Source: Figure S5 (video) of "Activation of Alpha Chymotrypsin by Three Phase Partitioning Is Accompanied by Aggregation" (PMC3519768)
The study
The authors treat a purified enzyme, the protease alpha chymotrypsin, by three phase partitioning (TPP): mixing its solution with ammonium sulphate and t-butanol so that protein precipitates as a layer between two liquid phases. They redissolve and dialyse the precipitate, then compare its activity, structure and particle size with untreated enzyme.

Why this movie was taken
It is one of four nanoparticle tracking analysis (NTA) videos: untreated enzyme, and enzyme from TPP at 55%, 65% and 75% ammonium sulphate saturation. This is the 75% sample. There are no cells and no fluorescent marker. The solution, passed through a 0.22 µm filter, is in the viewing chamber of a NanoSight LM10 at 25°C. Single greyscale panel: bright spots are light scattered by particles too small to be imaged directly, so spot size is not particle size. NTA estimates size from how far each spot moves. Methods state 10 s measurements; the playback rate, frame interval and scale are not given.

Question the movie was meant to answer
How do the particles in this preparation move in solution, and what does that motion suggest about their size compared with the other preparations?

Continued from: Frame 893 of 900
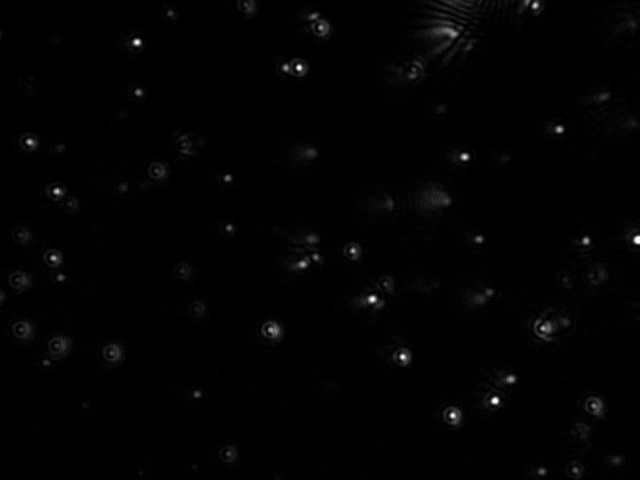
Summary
In this solution of TPP-treated chymotrypsin, water molecules jostle suspended particles, and smaller particles should diffuse faster. Single enzyme molecules are too small to be seen, so the visible scatterers are probably protein assemblies, though contaminants or nanobubbles remain possible. Times are frame numbers, because the frame interval is not given.

Several dozen separate particles are present at frame 1, and a broadly similar population remains at frame 893. By frame 63 neighbours move in different directions. Over the recording their mean-square displacement grows in proportion to time, as diffusion predicts, with a slow common drift (about 50 pixels) smaller than the random wandering (about 70 pixels).

Encounters mostly undo themselves. The first lower-right pair parts by frame 137, the left-edge pairs by frames 261 and 343, the long-lasting upper-right pair by frame 449 and a crowded left-hand spot by frame 567. A few pairs are still together at frame 893. Brightness often rises and falls, reflecting depth, interference or tumbling rather than growth. One flickering ringed particle below the centre is immobile throughout. No net aggregation is evident.

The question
The free particles move by Brownian motion: independent random steps, meeting and separating repeatedly (frames 137, 449, 567 and 829). Their mobilities are fairly uniform, with only slightly more spread between tracks than chance would give. Ringed and compact particles diffuse equally fast, so rings report depth.

Against the other three videos, the visible particles here diffuse slowly. After drift correction, the mean-square step between frames is about 44% of that in untreated enzyme, about half of that in the 55% preparation, and similar to or slightly below that in the 65% preparation, whose particles are more varied. By the Stokes-Einstein relation, the visible particles here would be roughly twice as wide as those in the untreated and 55% samples. This assumes equal frame interval, viscosity and magnification; focused spots are equally wide in all four videos, which supports equal magnification. It rests on one video per preparation, gives no absolute size, and misses particles too dim to detect. Slower motion therefore suggests larger assemblies at 65-75% saturation, but does not show what they are made of.

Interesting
1. The ringed particle below the centre keeps one position from frame 1 to 893 while flickering up to about tenfold within a few frames. Its displacement does not grow with time, and no particle that passed a 0.22 µm filter could be so slow through size alone, so it is probably attached to a chamber surface. A tethered, irregular assembly could flicker by turning. Confidence is high that it is immobilised, low for why it flickers. Gentle flow, a passivated chamber and a protein-free blank would test it.

2. Some pairs linger before parting, especially the upper-right pair (about frames 181-401). This could reflect weak, reversible attraction between protein surfaces, but simulated free diffusion with the measured mobility keeps about one pair in ten that close for as long, and many pairs meet here. Chance is enough, so confidence in attraction is low. Three-dimensional tracking at different salt and protein concentrations would test it.

3. The visible particles persist without obvious growth or loss, so they may be stable assemblies coexisting with unseen monomer, formed more fully at high ammonium sulphate. Confidence is low to moderate, since their composition is unknown. Separating assemblies from monomer by size-exclusion chromatography or centrifugation, then assaying protein and activity in each, would show which carries the enzyme activity.

